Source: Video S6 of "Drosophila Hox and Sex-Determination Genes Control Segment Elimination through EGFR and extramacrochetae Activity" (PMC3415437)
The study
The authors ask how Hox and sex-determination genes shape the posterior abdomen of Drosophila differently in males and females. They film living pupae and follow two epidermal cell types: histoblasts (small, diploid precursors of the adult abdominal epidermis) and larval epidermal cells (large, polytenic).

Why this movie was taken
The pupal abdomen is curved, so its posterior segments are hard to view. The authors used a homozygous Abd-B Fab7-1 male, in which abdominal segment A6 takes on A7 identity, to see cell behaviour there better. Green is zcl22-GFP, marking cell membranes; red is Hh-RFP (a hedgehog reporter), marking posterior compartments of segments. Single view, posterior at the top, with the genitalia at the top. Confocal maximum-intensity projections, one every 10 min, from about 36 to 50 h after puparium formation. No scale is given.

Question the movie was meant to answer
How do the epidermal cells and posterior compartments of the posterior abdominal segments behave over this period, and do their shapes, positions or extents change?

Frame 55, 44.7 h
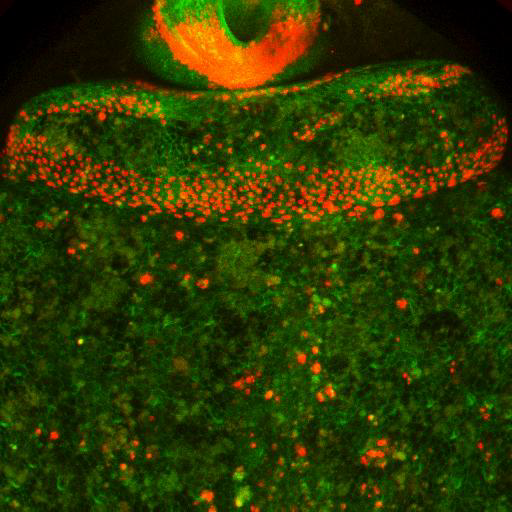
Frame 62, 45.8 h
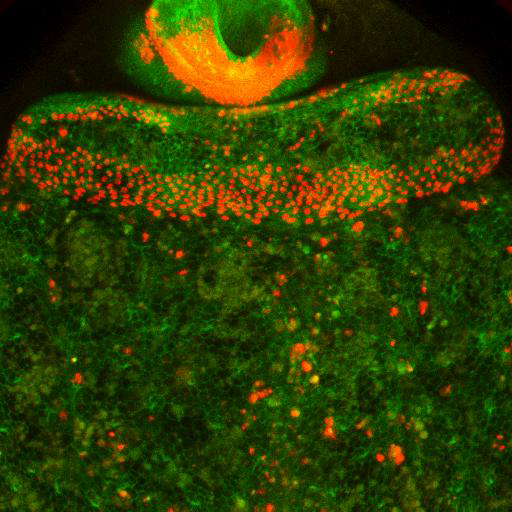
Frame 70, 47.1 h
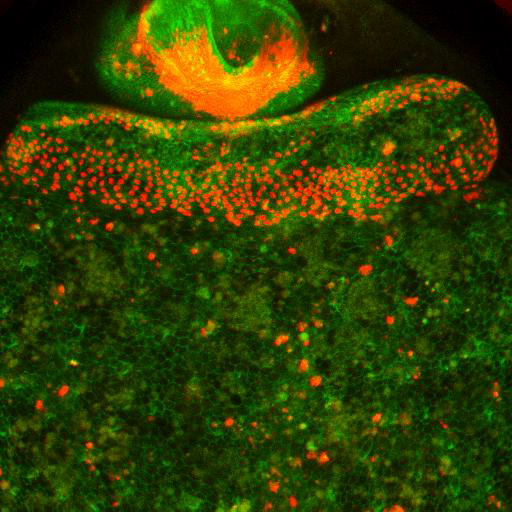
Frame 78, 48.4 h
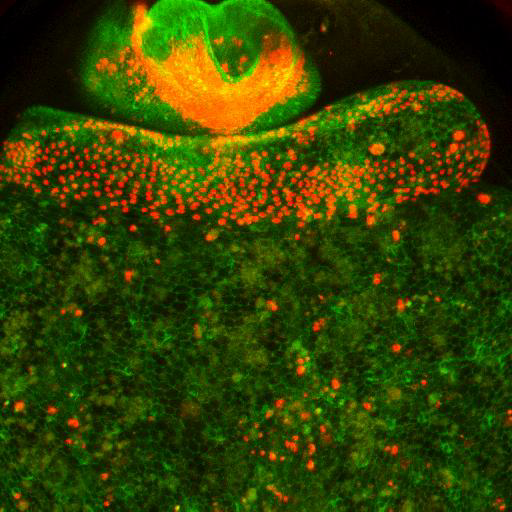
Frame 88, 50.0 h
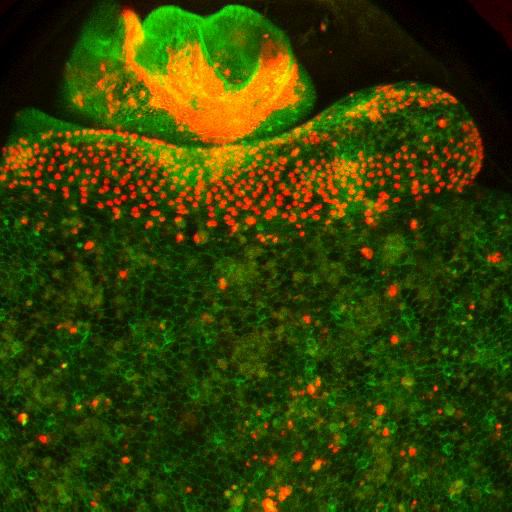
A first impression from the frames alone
A wedge of weakly Hh-RFP-positive, densely membraned tissue fills the last Hh-negative remnant. Frames: the green-dominated remnant left of the midline gains weak, crowded Hh-RFP from about 48.4 h. By 50.0 h it is an anterior-pointing wedge of dense zcl22-GFP linking rim and arc. Its signal is weaker and less clearly nuclear than in established arc cells. Inference: anterior cells may be starting hedgehog expression, a change of compartment identity. Apical constriction or infolding that brings layers together would look similar. The authors cite new engrailed expression in wild-type A7 anterior cells, which makes recruitment plausible.

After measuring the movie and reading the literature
A closing gap; identity change not shown
As the last patch of disappearing abdominal skin is squeezed out beside a male fly's developing genitalia, it turns hazy red, most likely because already-red neighbouring tissue closes over it; this one movie cannot rule out that its cells weakly switch on the red hedgehog marker.

What cannot be tested comes first. The movie is one pupa, shown as maximum projections, with no sections, lineage label or Engrailed stain. No other movie opened has this genotype and reporter. The event is therefore 1 of 1, and its cause is inferred.

In this Fab7-1 male the last tissue without hedgehog reporter lies between two Hh-positive regions: the A5p arc and a thin rim beside the rotating terminalia. The reader saw it become a green wedge with weak red and suggested new hedgehog expression, or alternatively infolding.

The wedge is real. Membrane signal in its core rises from 83 to 141 between frames 60 and 88 while neighbouring arc and body stay flat or fall. Red rises from 46 to 103 between frames 80 and 88, as a haze with about half or less of the arc's nuclear texture. Its tip is arc tissue that was already red hours earlier.

Closure is the likeliest cause, at about 70%. The rim moves 16-17 pixels and the arc 3-4 pixels towards each other in 3 of 3 strips. The remnant is still near background at frame 80, when only 7-15 pixels wide. Of 12 short nuclear tracks there, none both starts dim and brightens by more than 60 units. Haze adjoins a bright smear from the rim that looks like a fold, which is untested. Glare adds to the right flank but cannot explain the left.

A positive control limits this. Strong simulated onset was recovered in 4 of 5 cells, but weak onset in 0 of 5 and 1 of 5, with texture matching the real data. Strong nuclear onset is thus argued against; weak onset is not.

Several measurements lean the other way. Rigid closure underpredicts late red by 20-26 units in 3 of 3 wedge strips but in neither of 2 control strips. The front outran the tissue behind it by 2-5 pixels in 6 of 6 strips over frames 72-80. Red texture in the remnant rises, and 1 of 9 late tracks starts dim and gains more than 40. Folding, stretching and blur could produce these; so could a few recruited cells. I give weak new expression 18%.

The paper already says A6 and A7 vanish here while A5p reaches the genitalia, with extrusion in two constricting patches, and cites recruitment of some wild-type A7a cells. Figures S1 and S2 do not show this event. What remains new is a description of its last two hours. Interest is low.

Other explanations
1. Weak new hedgehog expression in some remnant A6a cells: about 18%. For: every item listed as against closure; de novo en in wild-type A7a cells, cited by the paper. Against: strong onset would have been detected (4 of 5 simulated cases) and gives texture 32-36 at frame 88, while the real value is 24.5; but weak onset gives 24.4-26.1, indistinguishable from the real data. 2. Glare or overlap from the saturated terminalia as the main cause: about 8%; likely contributor at x215-235, where the gap itself reads 204-226 at frame 88. Against, on the left (x165-185): the gap is 44 while tissue further from the terminalia is 149-150. 3. Hemocytes or debris: about 4%. Dim red bodies cross the remnant in frames 70-76; the final haze is sheet-like.

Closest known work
PMC3415437 (source, opened) is the nearest: same movie, reports constriction, extrusion and A5p reaching the genitalia, and cites conversion of some A7a cells to A6p (ref. 15). What is left as new is only the description of the late wedge and haze. Ref. 15 was not found in the searchable library and not read. PMC10504328 (passages opened): Engrailed appears in anterior-compartment A8 cells of the embryo; a precedent for compartment change in another segment and stage. PMC7729853 and PMC4207640 (search results only, not opened): en boundary straightening, and abd-A/Abd-B, in the pupal abdomen.

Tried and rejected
First front measurement: the threshold front jumped to the rim after the gap closed; redone for frames 62-80. Long nuclear lineages: 76-87% of nuclei linked per frame, about 2 px residual, and only 11% of wedge nuclei (21% elsewhere) traced to frame 62, so only short tracks were used. The earlier form of this report said one track was both dim at the start and rose more than 60; the joint count is 0 of 12 (one starts dim, a different one rises by about 61). Gap finder in a check is unreliable in early frames. The rigid model's rim shift is erratic in the right control (-17 to +37), and over frames 66-74 it errs in both directions, so its 20-26 unit shortfall is weak evidence. One script failed on syntax.

